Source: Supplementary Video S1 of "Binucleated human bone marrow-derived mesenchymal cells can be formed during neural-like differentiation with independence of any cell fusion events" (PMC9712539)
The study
The authors culture mesenchymal stromal cells from the bone marrow of healthy human donors (hBM-MSCs, passage 3-4), expose them to a neural induction medium, and follow the living cells and their nuclei by time-lapse microscopy.

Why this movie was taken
It is the overview of cell shape in the whole culture. The cells were transfected with histone H2B-GFP (a nuclear label) one day before neural differentiation, but the first and last frames show only a greyish-green transmitted-light view that looks like phase contrast, with no obvious GFP signal. Cells sat on collagen IV in a gridded dish (Grid-500); the bright straight lines around the single square field are probably the grid. They had 2 days in serum-free basal medium, then induction medium with retinoic acid, dibutyryl cAMP, BDNF, GDNF and IGF-1. The methods give one image every 30 min within the first 71 h after induction medium was added; the exact span of this clip is not stated. No clock or scale bar is visible in those two frames.

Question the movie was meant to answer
What happens to the shape and number of the cells over time in induction medium, and do all cells behave alike?

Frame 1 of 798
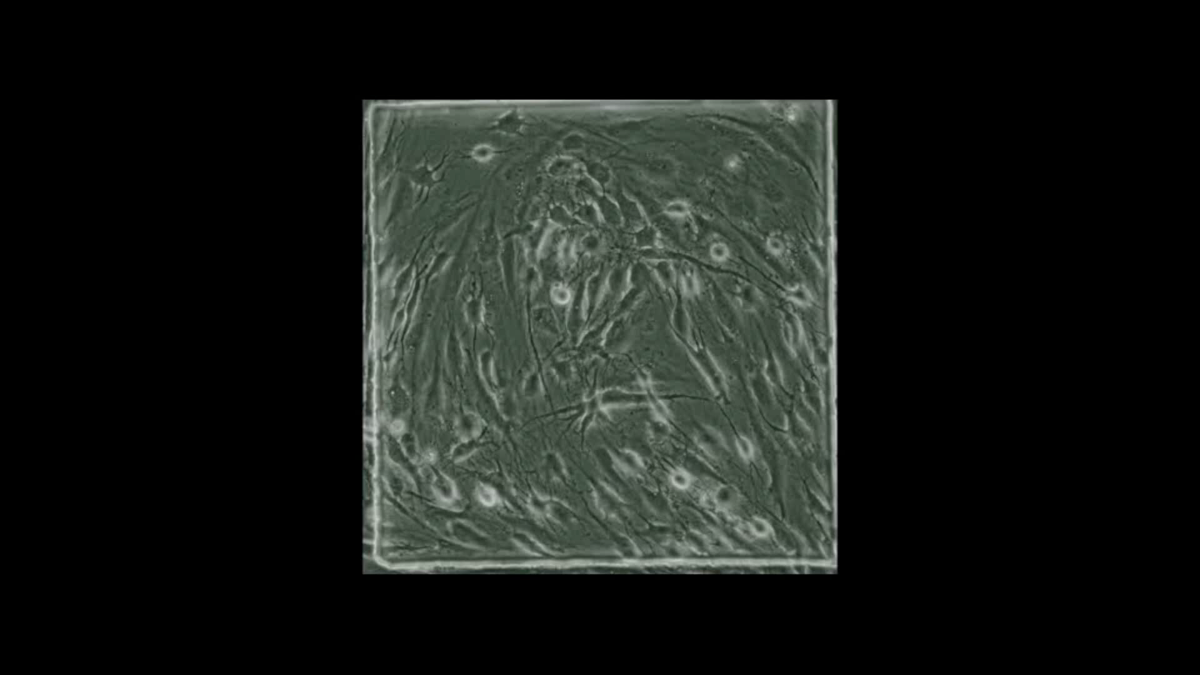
Stromal cells from human bone marrow form a mixed, adherent population, held to collagen IV by integrins and kept long or flat by actin stress fibres and myosin tension. The induction medium is about to test how much of that form is negotiable: dibutyryl cAMP activates PKA, which in many cell types lowers RhoA-driven contractility and lets cells become stellate, retinoic acid acts through nuclear receptors on transcription, and the growth factors may support survival if their receptors are present. A cell can gain a neuron-like outline by extending new processes or by shrinking back and leaving strands attached, and only time-lapse can separate the two.

At the start the culture is crowded and already uneven. Most cells are spindle-shaped or flat and lie side by side in curving streams, the typical fibroblast-like order of dense stromal cells. Scattered among them, several cells have compact bodies with thin, branching arms, and one near the middle stretches long processes across its neighbours. About ten are round with bright phase halos, so they are thick and weakly spread; they could be entering mitosis, retracting or dying. Some of this diversity probably reflects donor-cell heterogeneity and two days without serum, so branching alone cannot be credited to induction.

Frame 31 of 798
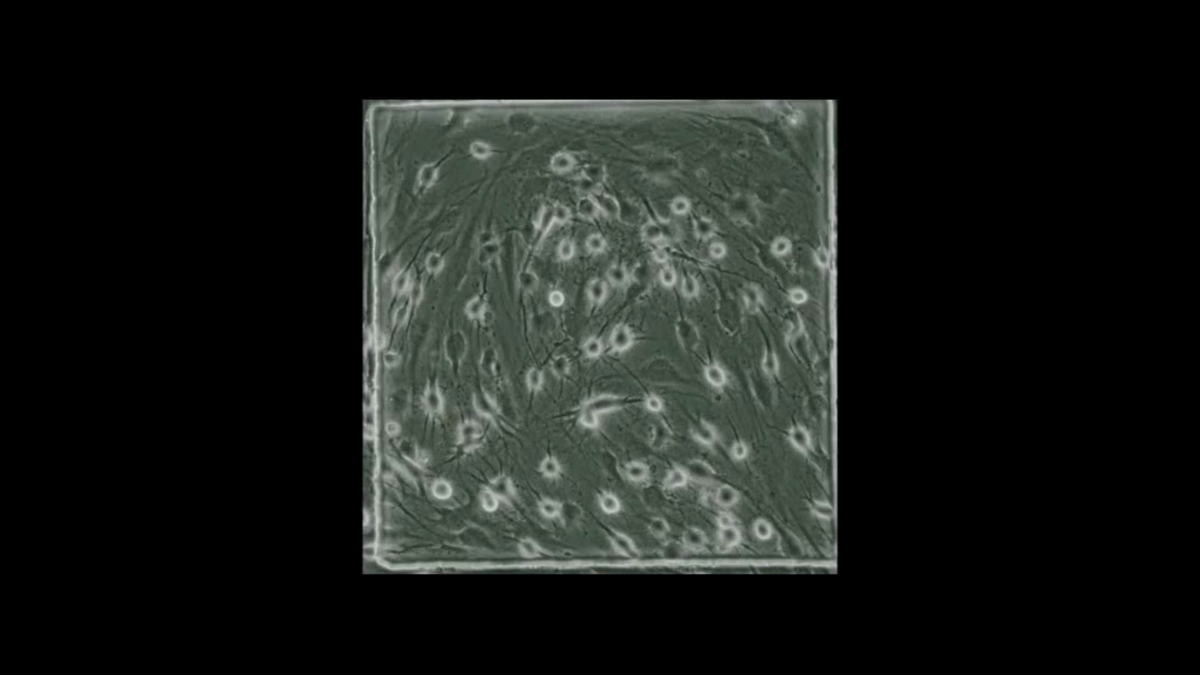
The stromal cells are giving up their spread form by pulling inward. Across the culture, spindle and flat cells shorten into thick bodies with bright phase halos, while thin, often radial strands stay anchored where their edges had been. These look like retraction fibres, membrane left at adhesions as the cytoplasm withdraws, so the neuron-like outline here comes mostly from shrinkage. Even the large branched cell near the middle loses reach as its body thickens, and the stellate cell in the upper corner loses most of its arms.

Haloed cells rise from roughly 20 to 50 in four new images, about 2 h at the stated 30-min interval, too early for a full neuronal programme. Dibutyryl cAMP probably contributes: in prostate cancer cells PKA inactivates RhoA and reshapes the cell without new protein synthesis (PMC3510439), and bone marrow stromal cells also round up with only retinoic acid and dibutyryl cAMP, so the growth factors are not required (PMC10848534). Stress from the medium change remains possible.

Mass mitosis is unlikely, since the rounded cells keep their strands and do not split into pairs. Some flat cells stay spread, and there is no obvious widespread loss, so responses are uneven.

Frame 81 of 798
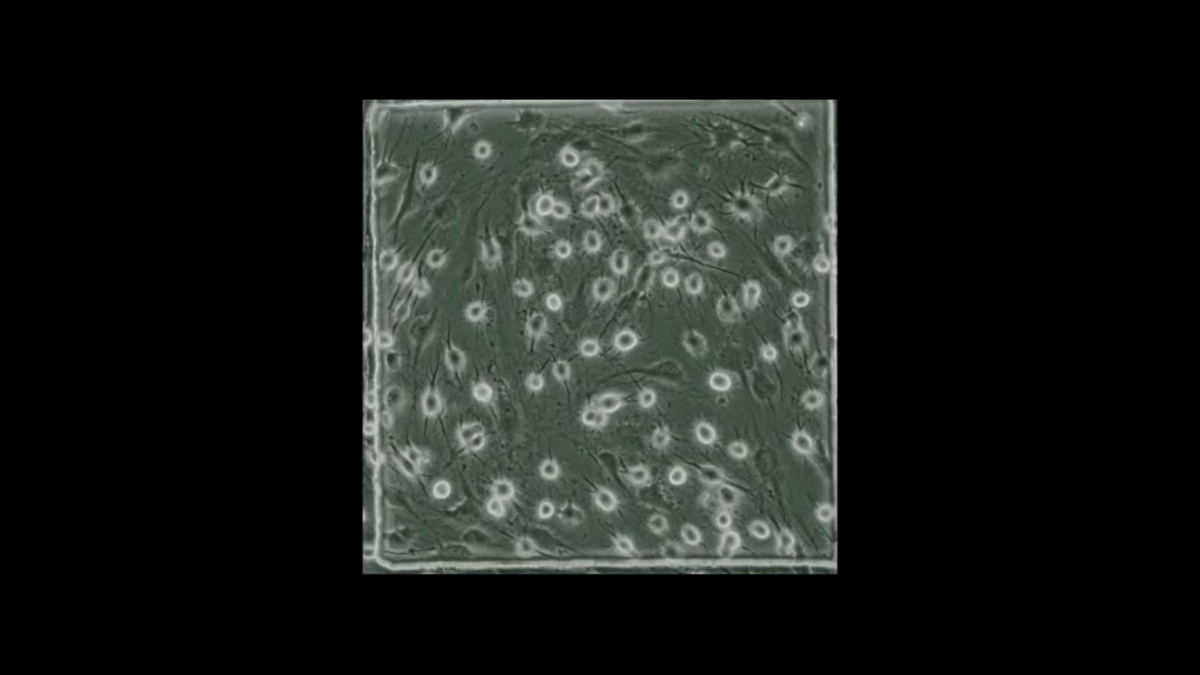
The retraction spreads to cells that had held out, while cells that contracted early lose much of their outline and approach simple spheres. In the middle of the culture, radial strands thin or disappear around bodies that now have smooth halos. One spindle cell pulls in its long tail and rounds up beside a neighbour. Broad, flat cells near the upper edge only now become spiky, their bodies thickening between anchored strands, so stellate shape looks like a stage each cell passes through at its own time.

That order supports retraction over neurite growth: residual strands probably shorten or detach as adhesions are lost. Late responders may have had stronger adhesions or more stress fibres. Most round bodies stay in place without fragmenting, arguing against widespread death, and a few flat cells remain spread.

Each image is held for 8 to 10 frames, so at 30 min per image this point is about 5 h into the recording. Rounding is fastest in the first hour or two and then slows, as expected if the most responsive cells contract first.

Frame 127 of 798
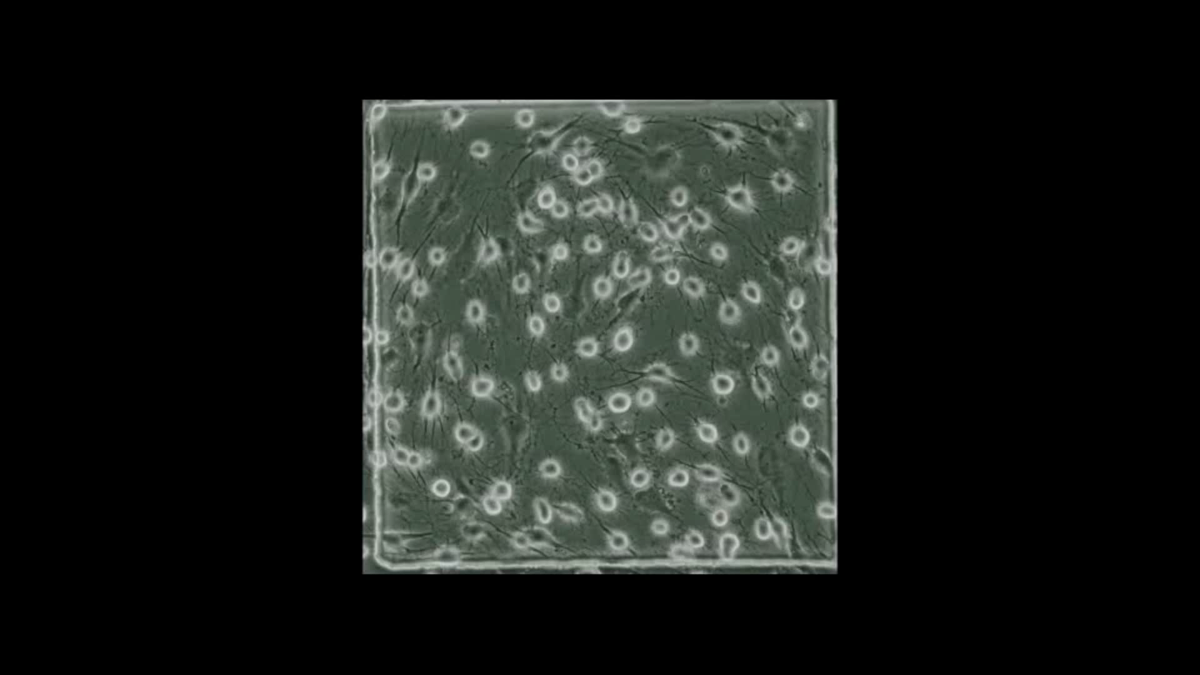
The late responders are now contracting too, and the flat cell in the centre shows how a star shape can arise. Its body gathers into a bright, thick mound, with most of the change late in the interval, while thin strands stay fixed across the area its broad edge had covered. They appear as the edge withdraws, with no growing tips visible, as expected for retraction fibres. A flat oval cell to its right narrows and thickens almost as late, and two cells at the upper edge round up.

The large branched shape near the middle resolves into one large round cell and two smaller bodies that stay in contact, so most of its arms came from cells lying across one another. Overlap explains the small pair better than division, since neither passes through a compact sphere, but division cannot be excluded.

Cells that rounded earlier stay attached but are not inert: several shift between round and oval, and a few move slightly. This argues against death. An active actomyosin cortex could do it; so could the nucleus, which in stromal cells rounded by similar medium moves about and pushes out transient bulges (PMC10848534). A few flat cells still hold out, probably because their adhesions or stress fibres are stronger, so timing remains the main difference between cells.

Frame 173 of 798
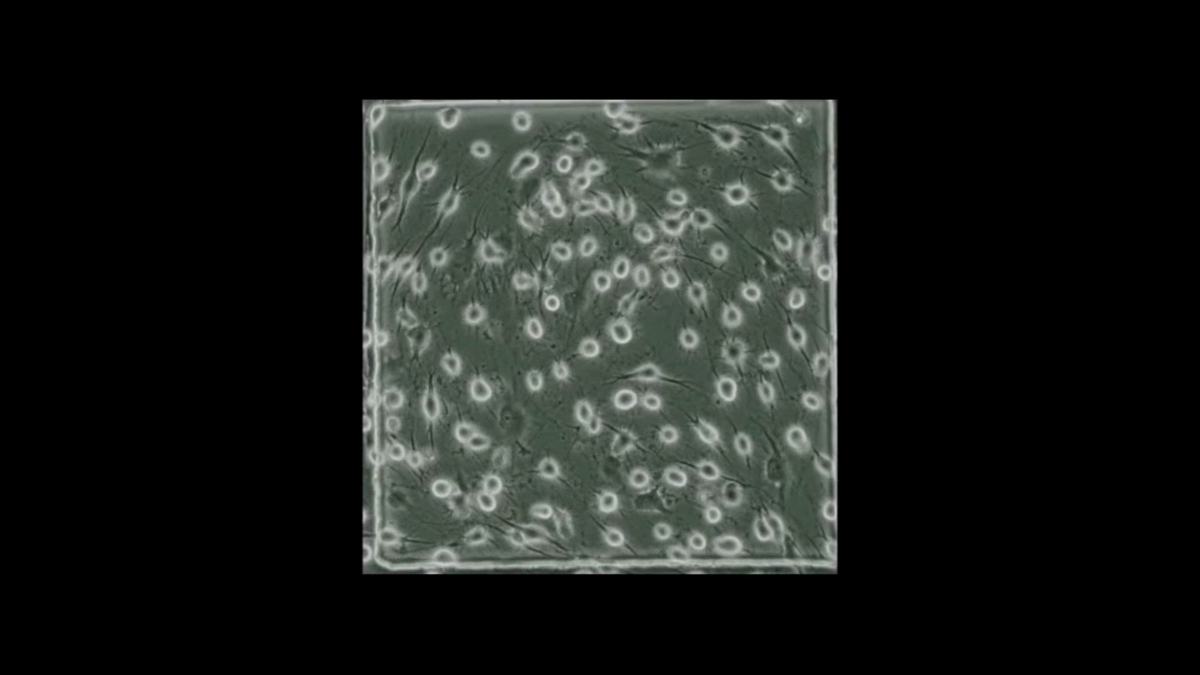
Contraction reaches most of the remaining flat cells, each on its own schedule. A long-armed spindle cell near the upper edge gathers into a smooth oval by the middle of the interval, and a dark, flat spindle near the centre becomes a thick, bright body at about the same time. A flat cell to its right turns spiky only near the end. The broad cell at the upper edge is caught midway: its margin scallops inward between strands that stay put, as expected when cortical tension pulls against a few surviving adhesions.

The central star cell loses most of its fan of strands, leaving a bright body with two tapering arms. Selective loss of strands can therefore make a bipolar, neuron-like outline without new outgrowth.

Rounded cells keep deforming. One large cell elongates to nearly twice its width, bulges at one end, then rounds again within about an hour without dividing. The cortex may be contracting, or a mobile nucleus may be pushing the surface out; phase contrast cannot tell them apart. Below the centre, another round cell becomes pointed at both ends, possibly an early return to polarity, though one cell is thin evidence.

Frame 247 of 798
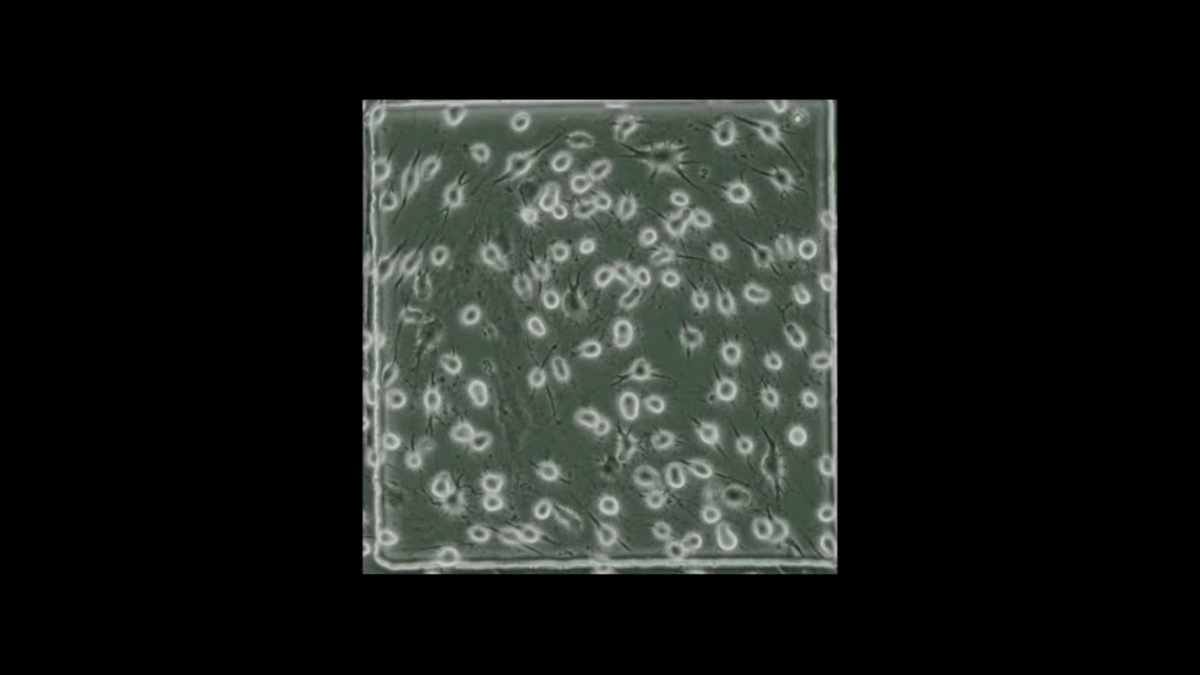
Some cells now appear to reverse course: a cell that had rounded up builds arms again, while late flat cells are still contracting. Below the upper edge, a smooth oval cell first stretches its body, then becomes a long spindle, and finally gathers its cytoplasm into a thick centre between two tapering arms. These arms reach past its former outline, so they cannot be retraction fibres left by it; renewed protrusion and adhesion must be involved, although it may follow strands left by neighbours. Left of centre, a fine, branched process becomes linked to a small round cell, probably another outgrowth. My earlier view that shrinkage makes the arms therefore no longer covers every cell.

Meanwhile, the broad cell at the upper edge finally collapses into a star, a ragged flat cell near the bottom rounds up, and the central bipolar cell's arms shorten. One very flat cell instead lengthens. Polarity alone does not establish neuronal identity.

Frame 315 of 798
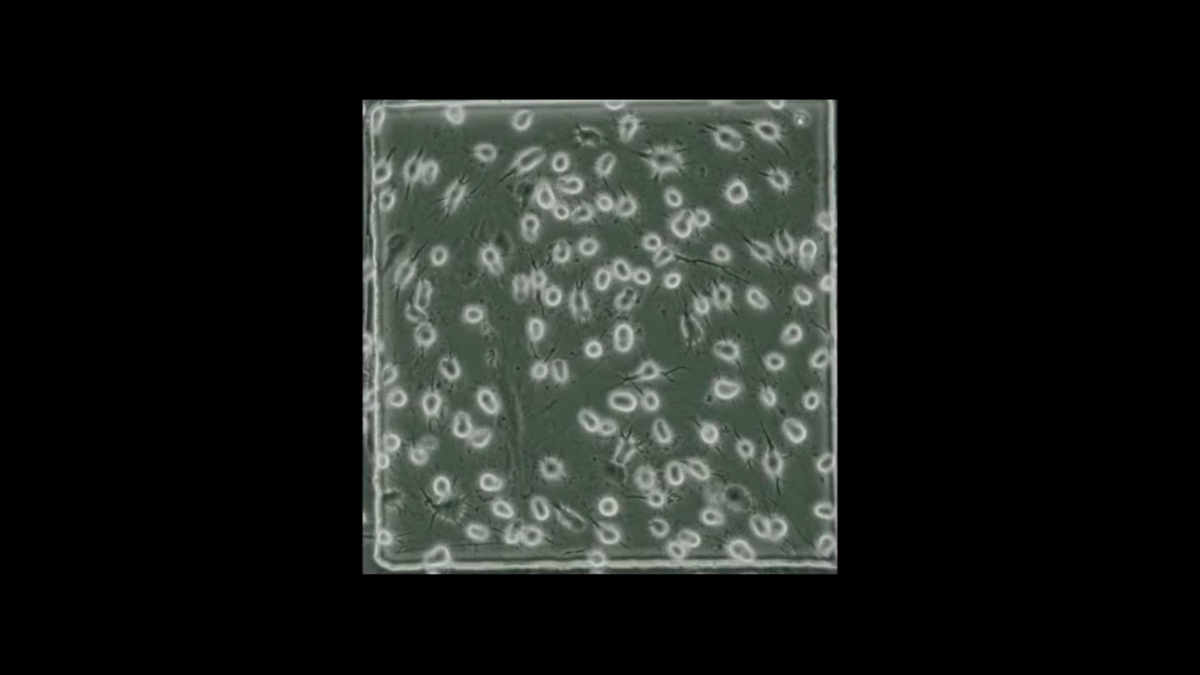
The culture is now a mix of contraction and renewed protrusion, and individual cells switch between them. The cell that had rebuilt two arms below the upper edge draws most of them back into a thick oval. Nearby, the large star pulls in its long strands, while a smooth oval cell loses its halo and becomes flat and spiky. Flattening also reaches a small spiky cell near the bottom, which grows branched arms as it thins. The two-armed central cell gains a forked right arm, and a small cell above it acquires a darker, branched process.

These reversals suggest that neither state is fixed. Probably Rac- or Cdc42-driven protrusion and RhoA-driven contraction are close to balance, so small changes in adhesion can tip a cell either way.

Left of centre, the small round cell that put out fine processes loses its longest, downward one within about half an hour, but keeps a V-shaped pair on the opposite side that shortens and lengthens again. The outgrowth there is therefore real but selective: some processes hold, others are withdrawn. I see no clear division or widespread loss.

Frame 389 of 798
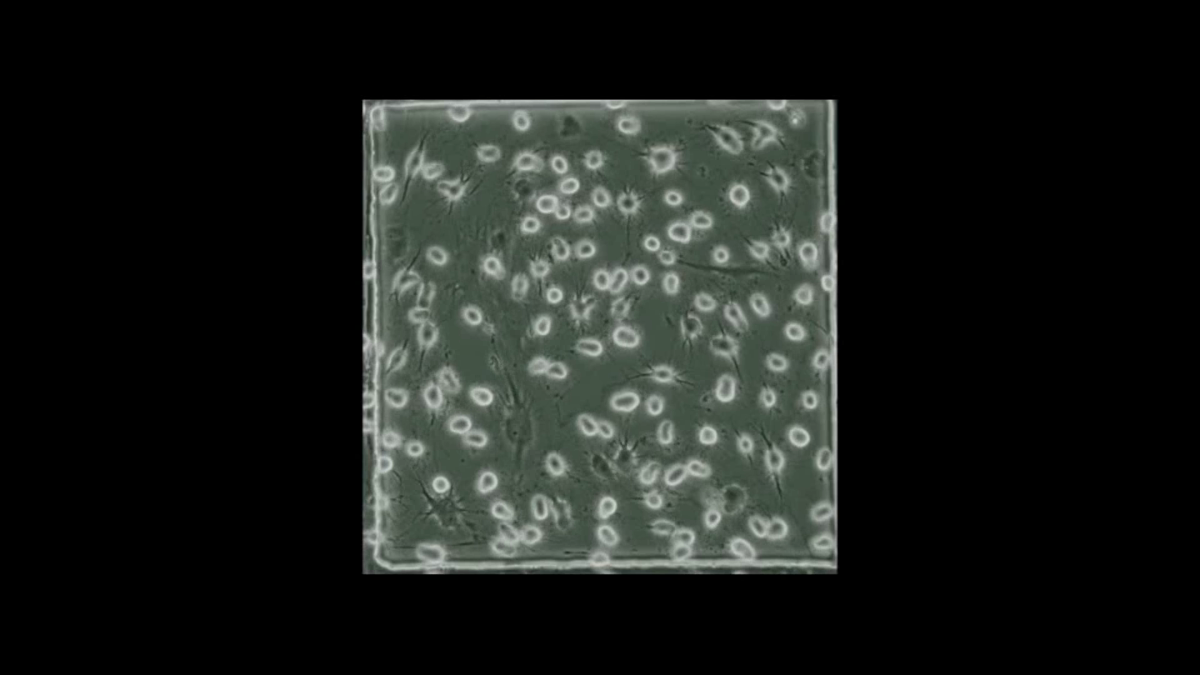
The stromal cells remain in two-way exchange between rounded and spread forms, with no shared direction. Left of centre, a very flat holdout draws its ribbon-like cytoplasm toward the middle, forming a broader body with dark, forked arms, yet it stays thin and halo-free. It is consolidating without rounding up, so adhesions under the body probably still hold. Below the upper edge, the spiky flattened cell instead loses its arms and spreads into a dark patch, while an oval cell at the upper left lengthens into a spindle.

The central two-armed cell shows how anchored arms can be used: its body shifts toward the forked arm while the arm tips stay nearly fixed, so that arm shortens. Actomyosin pulling between adhesions probably moves the body.

The branched process I assigned to a small cell above it has broadened mid-length and tapers at both ends, so it may be a separate thin cell. Near the bottom, the flattened star keeps its branches, making it a longer-lived form. I see no clear division or widespread loss.

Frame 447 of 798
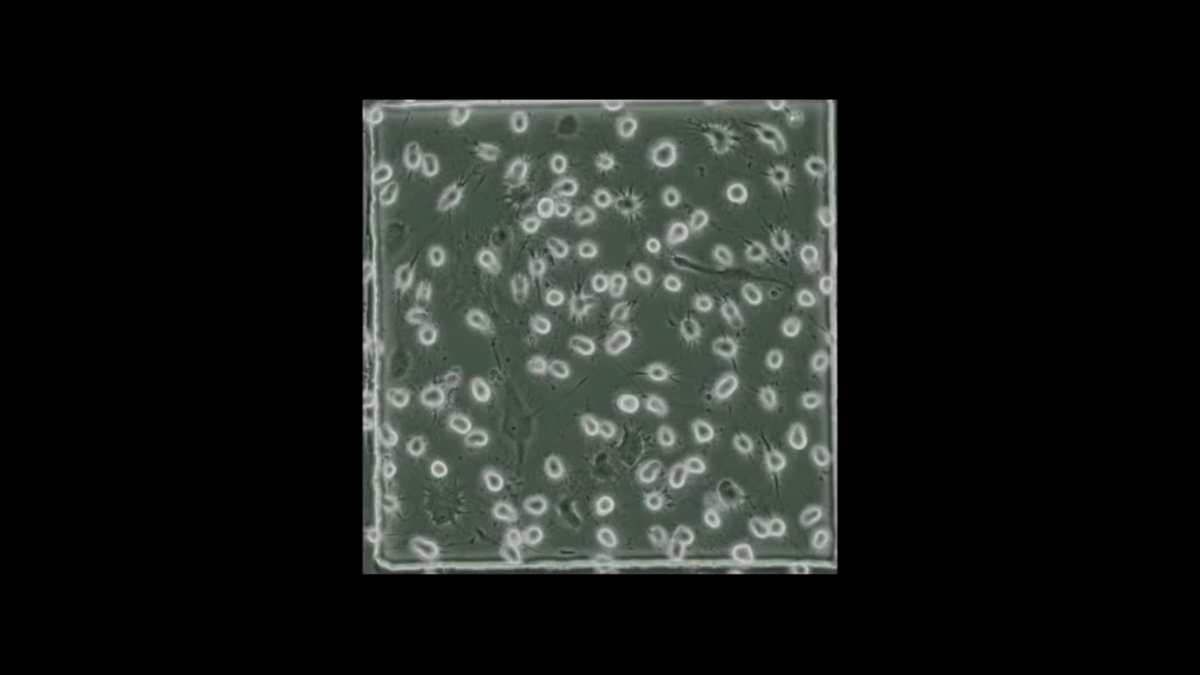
Dark, halo-free patches turn out to be living flat cells: at the right edge one gathers into a spiky star, then quickly becomes a round, haloed body. Lysed cells would not contract like that, so rounded, starry and flat forms are probably states one cell can enter and leave.

Others go the opposite way. A ragged cell near the bottom loses its halo and darkens fairly abruptly, a neighbouring star spreads into a scalloped sheet, and the flattened star I called longer-lived trades its branches for a short-spiked rim. Probably protrusion and new adhesion win locally. Meanwhile the large star above centre smooths early, the central two-armed cell loses its forked arm, and the very flat holdout thins again, so its consolidation was temporary.

Late on, a small round body vanishes as the nearest end of the thin process thickens; they may be one cell after all, contrary to my last note. One left-side cell shrinks to a crumpled remnant, possibly dying. I see no clear division.

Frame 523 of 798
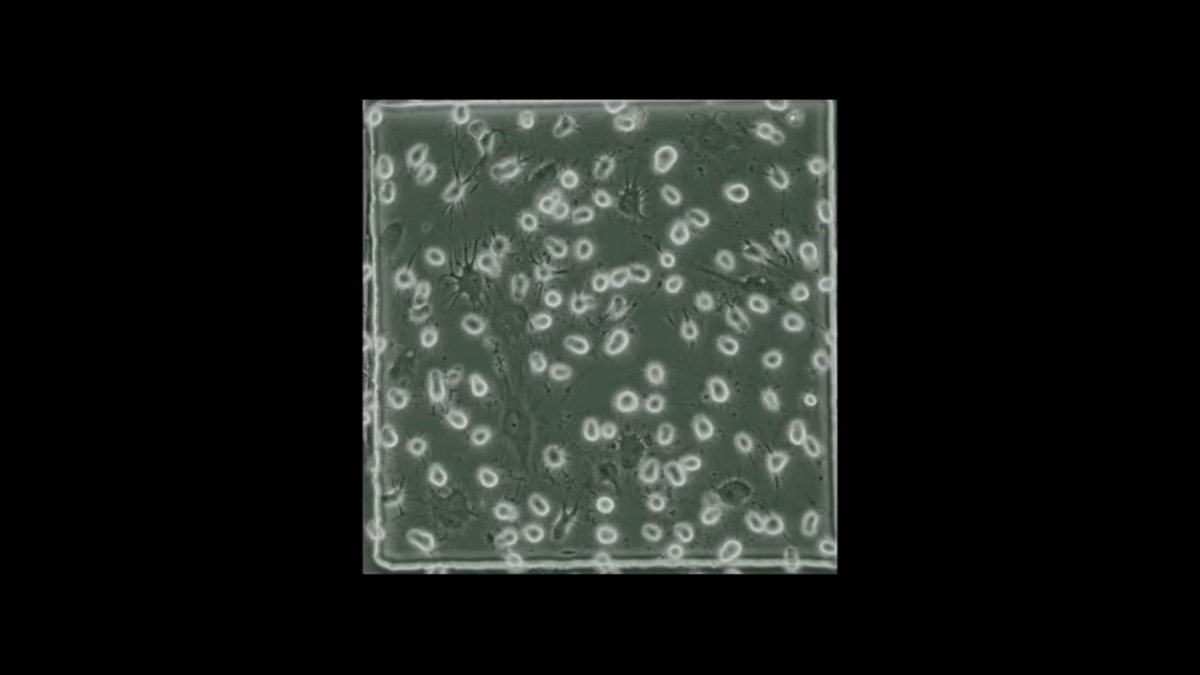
The stromal cells keep exchanging forms, and the star now proves to be a stage on the way out as well as in. The large star near the upper right loses its halo, darkens and becomes a nearly invisible granular sheet over about 3 h, while another above centre flattens more slowly, keeping short spikes. Probably protrusion and new adhesions refill the space between their anchored strands.

Other cells contract. A dark flat patch at the upper edge gathers into a haloed, spiky body, and left of centre a spread cell, visible before only by its faint nucleus, condenses late into a dark star. This takes about 2 h: long strands are left at one edge first, then the rest of the margin scallops inward. That order points to actomyosin pulling the edge away from surviving adhesions rather than to neurite growth. The central two-armed cell becomes round, so its bipolar form was temporary.

The thin cell to the right shifts its thick body toward its far end, leaving a tail: it is probably a whole migrating spindle. One haloed cell at the right briefly compacts and then enlarges again without dividing. I see no clear division or widespread loss.

